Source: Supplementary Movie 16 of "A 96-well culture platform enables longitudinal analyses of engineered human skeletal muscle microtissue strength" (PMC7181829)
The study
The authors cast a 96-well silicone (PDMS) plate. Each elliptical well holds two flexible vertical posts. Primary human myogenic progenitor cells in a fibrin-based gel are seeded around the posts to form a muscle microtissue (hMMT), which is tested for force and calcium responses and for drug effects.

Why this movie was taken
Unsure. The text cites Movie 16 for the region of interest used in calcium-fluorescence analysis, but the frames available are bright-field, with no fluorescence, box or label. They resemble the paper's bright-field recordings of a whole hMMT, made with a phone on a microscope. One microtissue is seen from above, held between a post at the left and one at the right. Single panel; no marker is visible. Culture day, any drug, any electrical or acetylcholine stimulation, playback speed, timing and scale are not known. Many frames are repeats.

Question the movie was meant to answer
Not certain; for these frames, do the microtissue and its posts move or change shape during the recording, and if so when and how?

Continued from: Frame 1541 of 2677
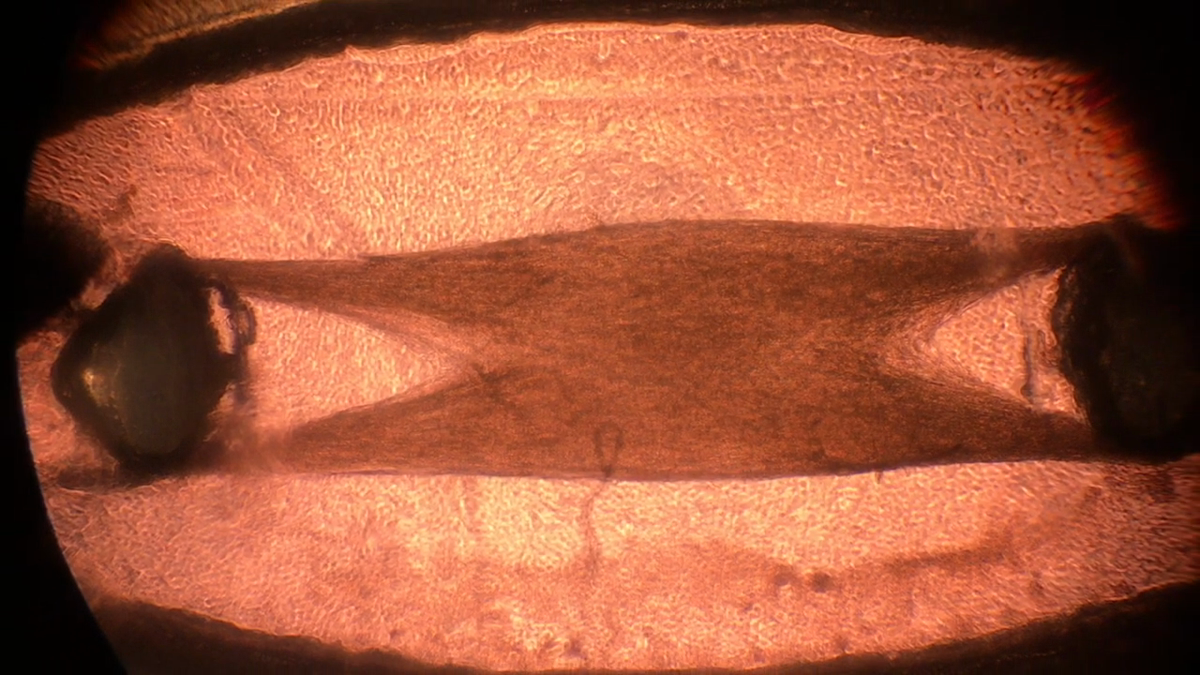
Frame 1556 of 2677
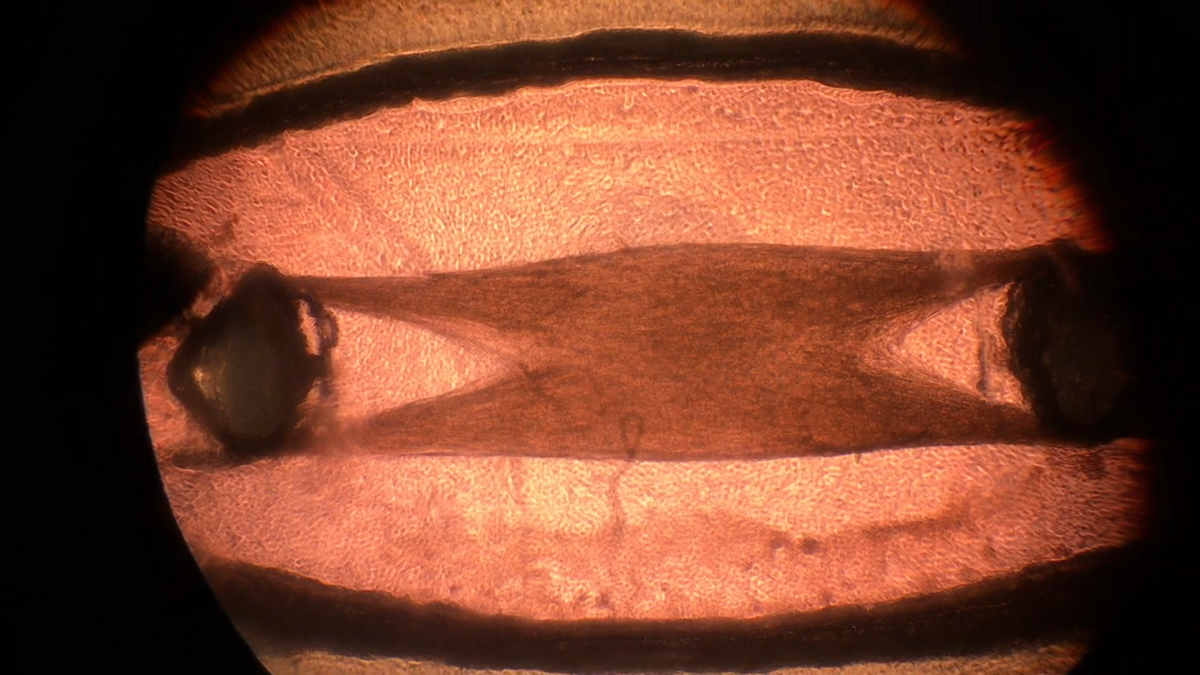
The microtissue remains at rest, neither contracting nor recoiling. Body width, the distance between the gap apices, the strand-to-spur spacing and the left post's own width all shrink by about one-sixth. The post spacing shrinks by nearly the same amount, so this is zoom-out rather than shortening. The strand on the lower flank stays a closed loop, and the arms remain attached to both posts.

With both long walls of the well now in view, the resting body spans only about two-fifths of the well's mid-width. On this platform the cell-laden gel is cast to fill the well, and cells then pull in and remodel the fibrin, so this narrow band probably records that earlier compaction. It touches neither side wall, so its tension should be borne mainly by the posts. That is what post-based force readings require, although drag or contact beneath the tissue cannot be judged from above.

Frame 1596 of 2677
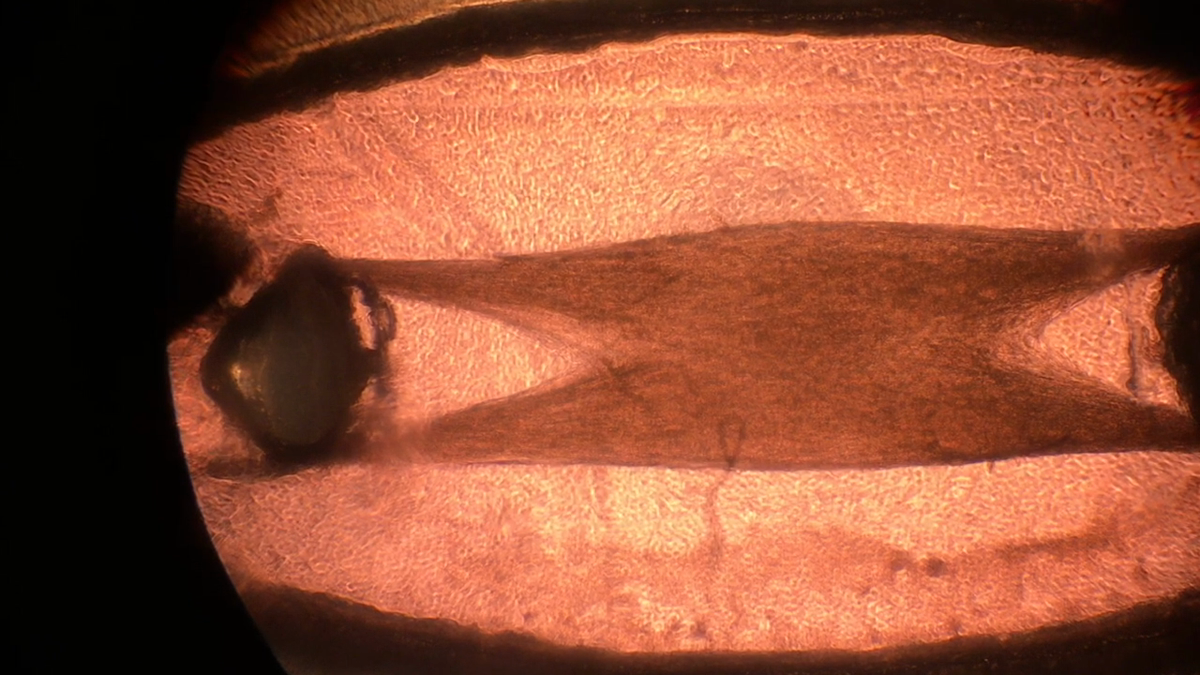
The microtissue stays at rest, with no shortening, bulging or recoil. Body width, the spacing of the gap apices, the distance from strand loop to spur and the distance between the posts' inner edges all grow together by roughly one-seventh. Marks on the well floor spread by about the same amount, so this is renewed zoom and not muscle widening. The strand on the lower flank remains a closed loop, and the left arms stay anchored to their post.

Both gaps keep their unequal depths relative to the post spacing, so the resting balance between tissue tension and post stiffness appears unchanged since the second relaxation. The myotubes are probably still at low calcium with few cycling crossbridges, leaving compacted matrix and passive myotube tension to hold the shape. No spontaneous twitch is visible, but so short a quiet spell says little about how often the tissue would contract unprompted.

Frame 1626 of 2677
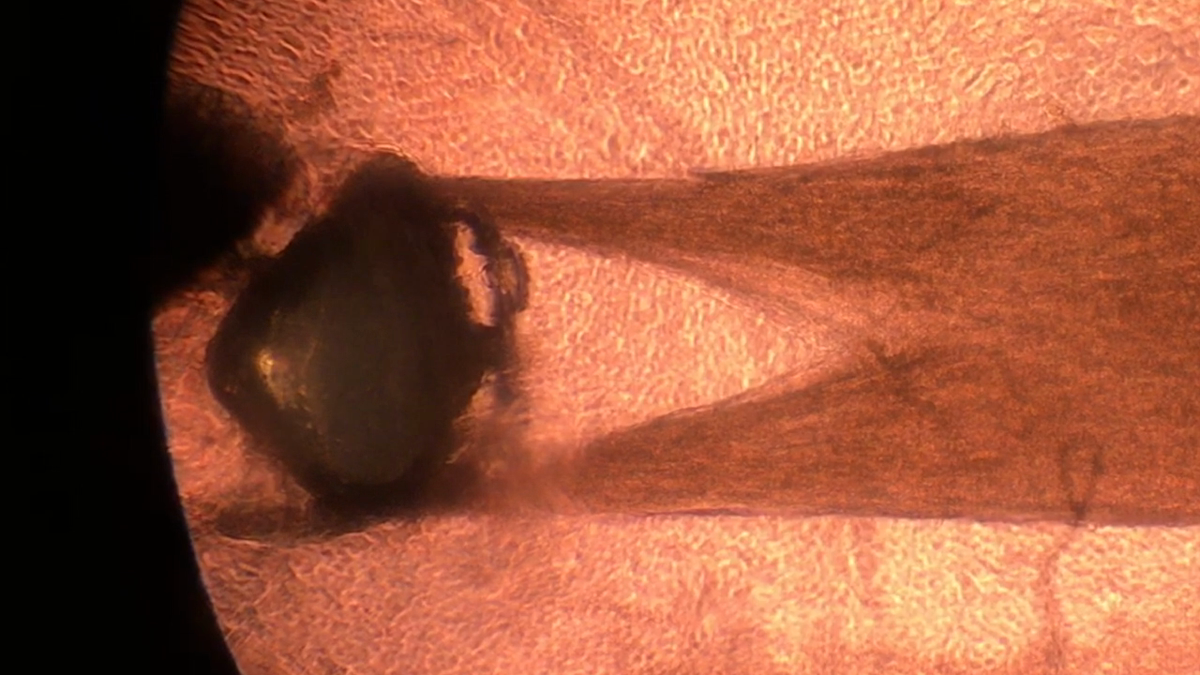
The microtissue remains relaxed, and the left post neither bends nor recoils. The post's size and the distances from its outer tip to the gap apex, the strand loop and a mark on the upper flank all grow by a little over 60%, so this is zoom. A contraction would have drawn the apex and loop away from the post, and the loop stays closed.

The closer view shows how load probably reaches the post. The upper arm tapers to a narrow, sharply outlined strip at the post's shoulder, while the lower arm blurs before reaching it, probably because it lies at another depth or thins there. If total tension is similar along the tissue, the narrower arms bear more stress than the body, which fits their stretching during contraction. A pale, streaked layer lines the upper arm and curves into the apex, resembling the aligned, probably thinner rim at the right end.

With the right post gone, only left-end movement can be compared with a post.

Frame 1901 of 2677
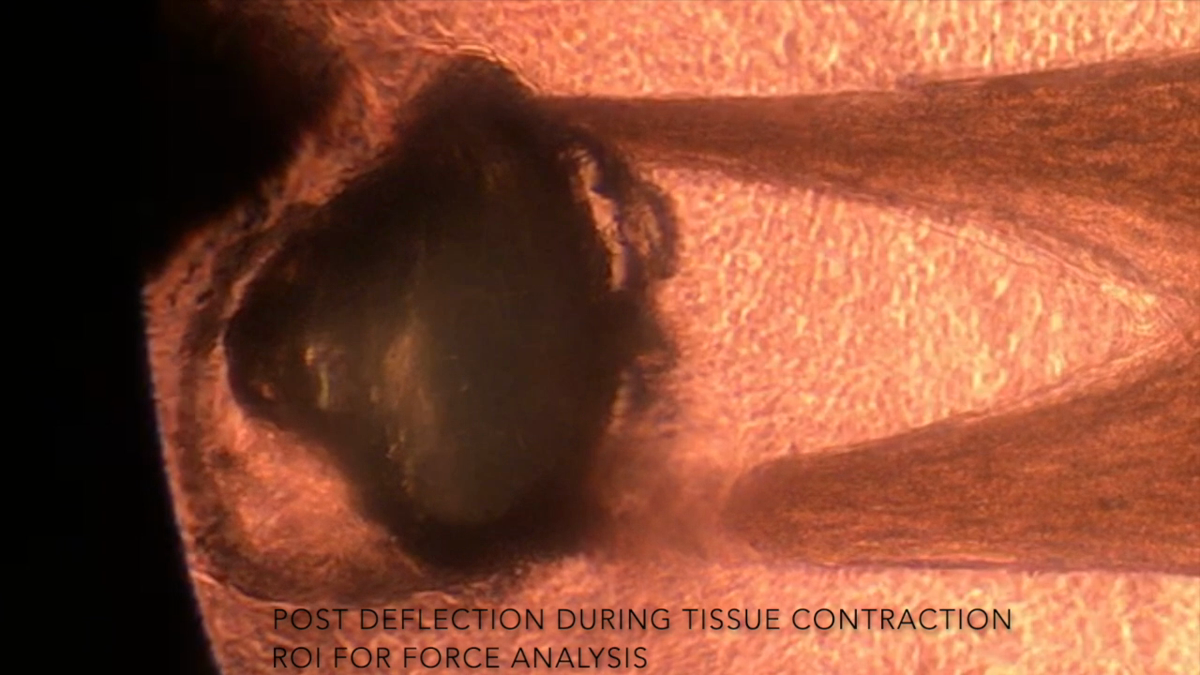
The microtissue contracts again and visibly bends the left post, which the authors' caption identifies as the deflection read for force. The zoom has almost stopped by frame 1656, so the later changes are real. Bending starts at about 1660: the gap apex moves away from the post and a notch of exposed floor opens behind the lower outline by 1676. By 1718 the post's dark body has nearly closed the bright slit behind its inner flap. The pull then grows slowly to a peak near 1850, begins to ease at about 1860, and by 1901 the slit has partly reopened as myotube pull falls and the elastic silicone springs back.

The post's outer tip moves only about a fifth as far as its lower outer outline. This suggests a tilt, with parts at different depths moving by different amounts, so force estimates depend on tracking one consistent height. The arms stay attached without obvious slipping, passing the pull to the post.

The left arms start this contraction 6 to 8% of their excursion short of their opening position, so it is not the first contraction replayed. Its peak deflection nonetheless matches the first closely, suggesting that force is well maintained.

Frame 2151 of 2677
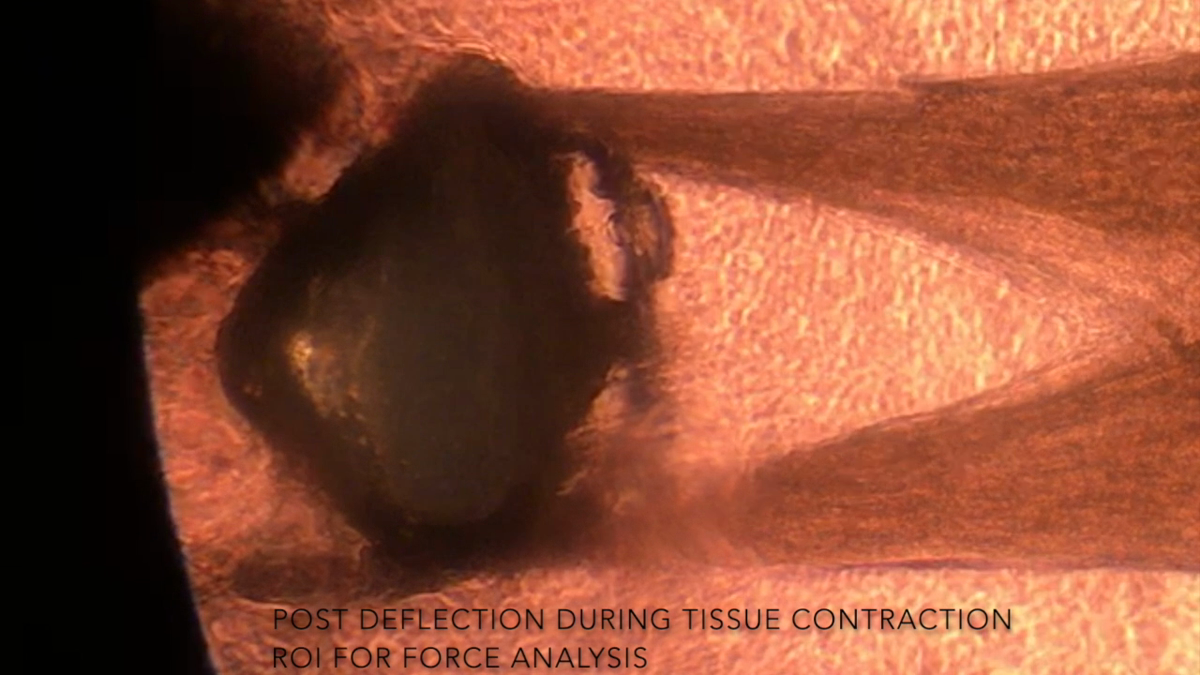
The microtissue relaxes and the left post springs back, so the tissue-post system returns close to rest. Most of the recoil occurs by frame 1943 and almost all by about 2000. The slit behind the post's inner flap reopens, the lower outer outline moves back over the exposed floor, and the gap apex retreats toward the post, bringing the dark mark beside it into view. The post and arms recoil together, as expected if falling crossbridge force lets the bent silicone pull the tissue back out.

The outer tip again moves much less than the lower outline, supporting a tilt. The lower arm's sharp, rounded end near the post blurs as tension falls, so that attachment probably shifts in depth too.

From about 2026 to 2151 only a faint creep toward the post continues, a few per cent of the excursion and mostly in the arms. The tissue ends within about 3% of its position before this contraction. Such a tail fits viscoelastic matrix settling after the crossbridges have let go; a last slow loss of active tone is also possible. Both arms stay anchored, so this tetanus leaves no obvious damage.

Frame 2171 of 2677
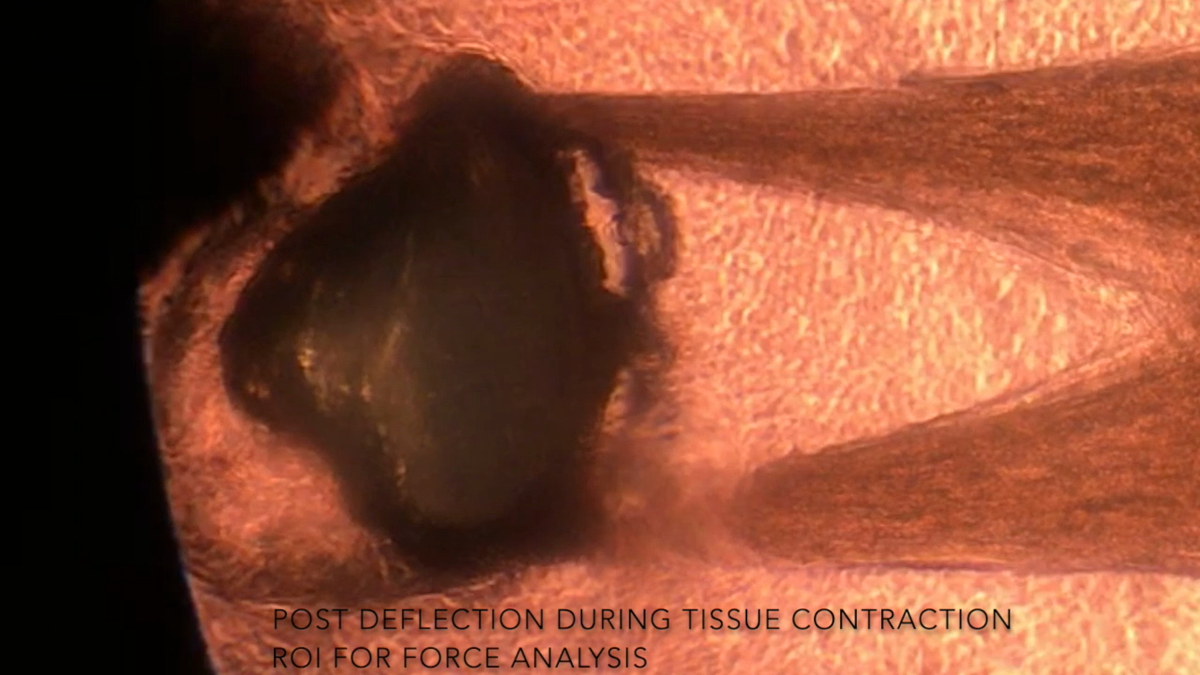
The myotubes begin another contraction, and the left post is already bending under their pull. The first yielding is slight at about frame 2151 to 2154. By 2161 the post's lower outer outline has drawn in toward the tissue, and by 2171 it has withdrawn further, leaving a notch of exposed floor. The gap apex moves away from the post, carrying the dark mark beside it out of view, while the slit behind the inner flap narrows. The outer tip barely shifts, so the post tilts as before. There is no plateau yet, so force is probably still rising as calcium recruits more cycling crossbridges.

The lower arm's end near the post sharpens again while it is loaded, which supports the idea that this attachment changes depth with tension. Both arms stay attached.

The onset is abrupt and the opening course closely resembles that of the third contraction, as expected if the same kind of stimulus train has restarted. It comes about 490 frames after the third began, compared with about 560 to 590 between earlier onsets. Because the footage is edited around zooms, these intervals cannot be turned into a stimulation rate.

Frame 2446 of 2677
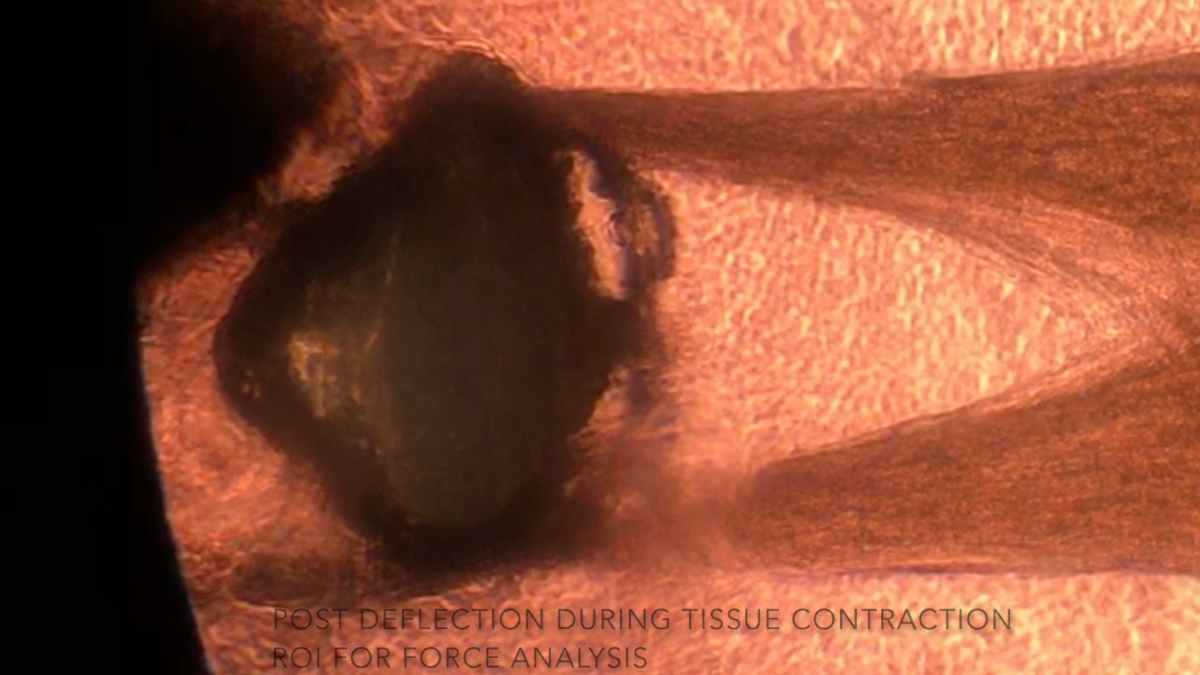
The contraction that was just starting reaches full strength, holds, then mostly relaxes, bending and releasing the left post. Most of the bending is done by frame 2217; it then creeps up slightly to a peak near 2355, begins to ease at about 2365, and release is well under way by 2400. By 2446 the slit behind the inner flap is open again, the gap apex has moved back toward the post, and the outer notch is shallower than at 2171. Calcium is probably falling as crossbridges detach, letting the post's elasticity pull the tissue back out.

A dark arc behind the post shifts toward the tissue at the peak and back during release, much further than the post's outer tip. It could be another level of the tilting post or tissue wrapped behind it. Either way, measured deflection, and so calculated force, depends on which structure is tracked.

Both arms stay attached. The plateau falls a few per cent short of the third contraction's at the same stage, in both the arms and the post, and it lasts about 15 frames longer. It is therefore a separate contraction. The small deficit could be slight fatigue or ordinary variation; one pair cannot tell.

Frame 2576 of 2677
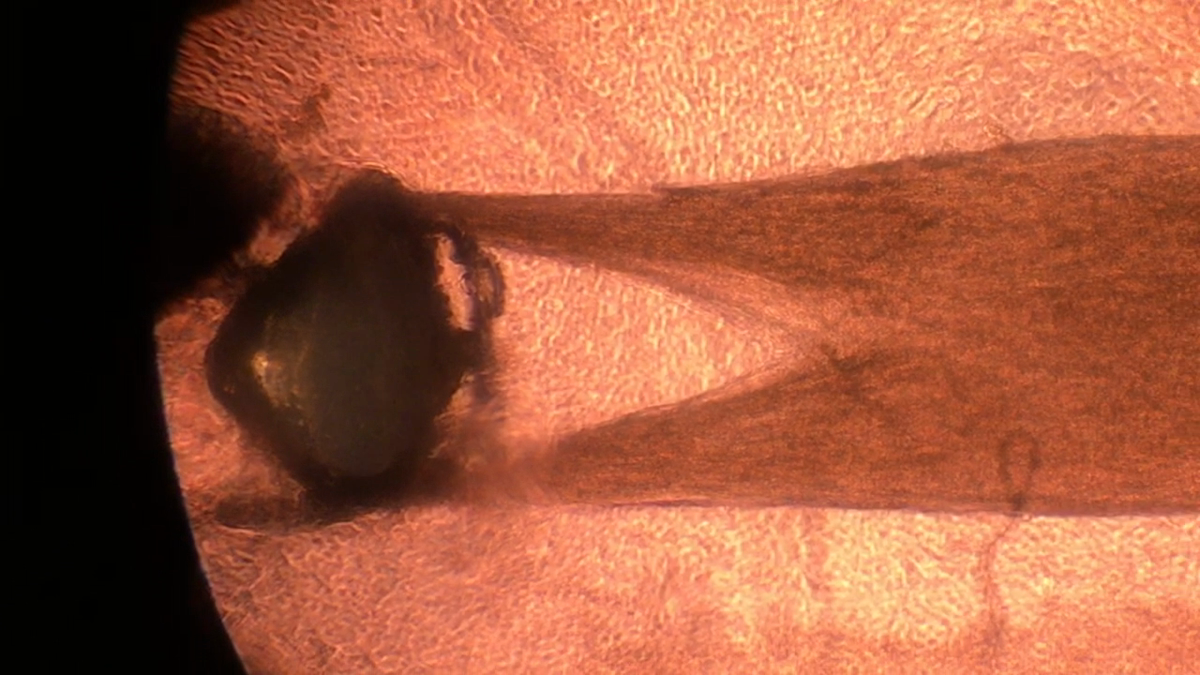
The microtissue nearly finishes relaxing, with the left post settling as well. Some recoil remains: between about 2446 and 2489 the gap apex edges back toward the post and the dark mark beside it returns to view, while the bright slit behind the inner flap stays open. A faint creep of the arms continues to about 2540. The small, late step suggests that most crossbridges had already detached, leaving post elasticity and stretched matrix to take up the remaining slack.

From about 2551 the view widens. The post's width and its distance to the gap apex shrink together by a little over a third, so this is zoom-out and not shortening.

The wider view restores the strand on the lower flank, which is a closed loop, its resting form in earlier cycles. The central myotubes have therefore largely re-lengthened too. Just before the zoom the arms still lay a few per cent of their excursion short of their place before this contraction, and that gap was still closing. Slow viscoelastic recovery explains this better than slippage, since both arms remain anchored.

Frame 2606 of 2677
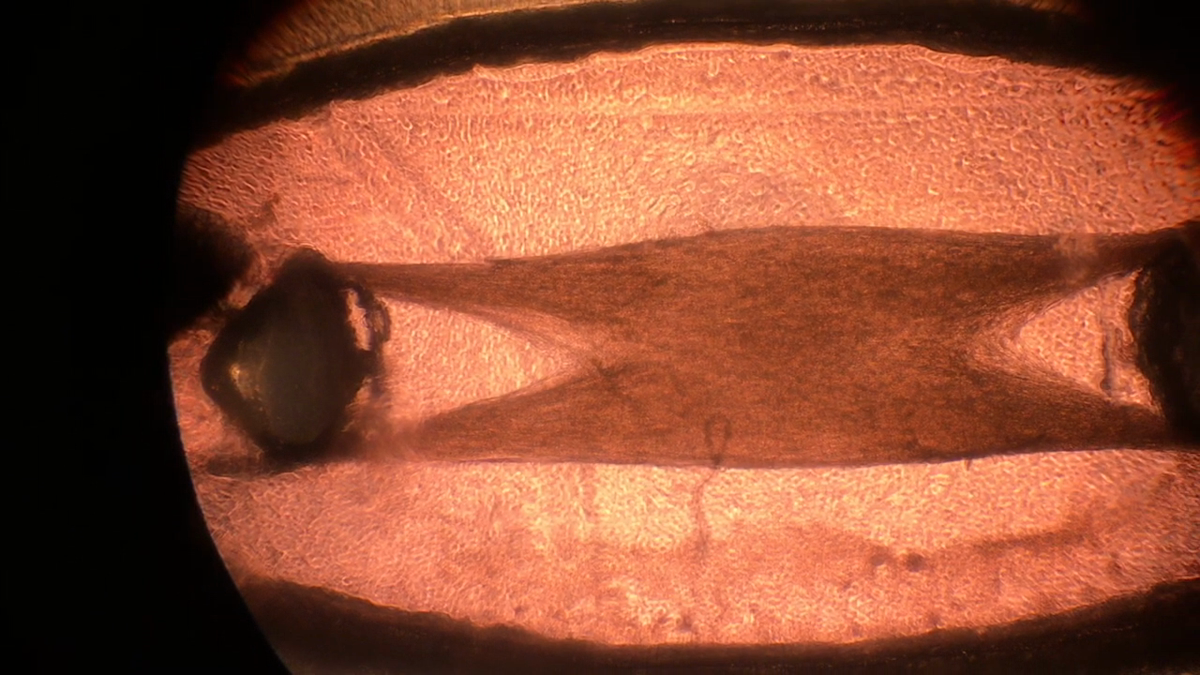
The microtissue stays relaxed, with no new contraction or obvious recoil. The left post's width, its distances to the gap apex and strand loop, and the body's width at the loop all shrink together by a little over a third. This is zoom-out, since shortening would have widened the body while drawing the apex away from the post, and the loop stays closed.

The right end, out of view through the last two contractions, is back and still anchored, with both arms reaching its post. The left gap again spans just over a quarter of the post spacing and the right about a sixth, or about a fifth including its thin rim. The body fills about two-fifths of the well's mid-width, as it did before those contractions. The tissue therefore shows no gross residual contracture or slippage at either end, although a shortfall of about one per cent of the post spacing would be hard to see while the view is still changing. Passive tension and post elasticity have probably returned to nearly the same balance.

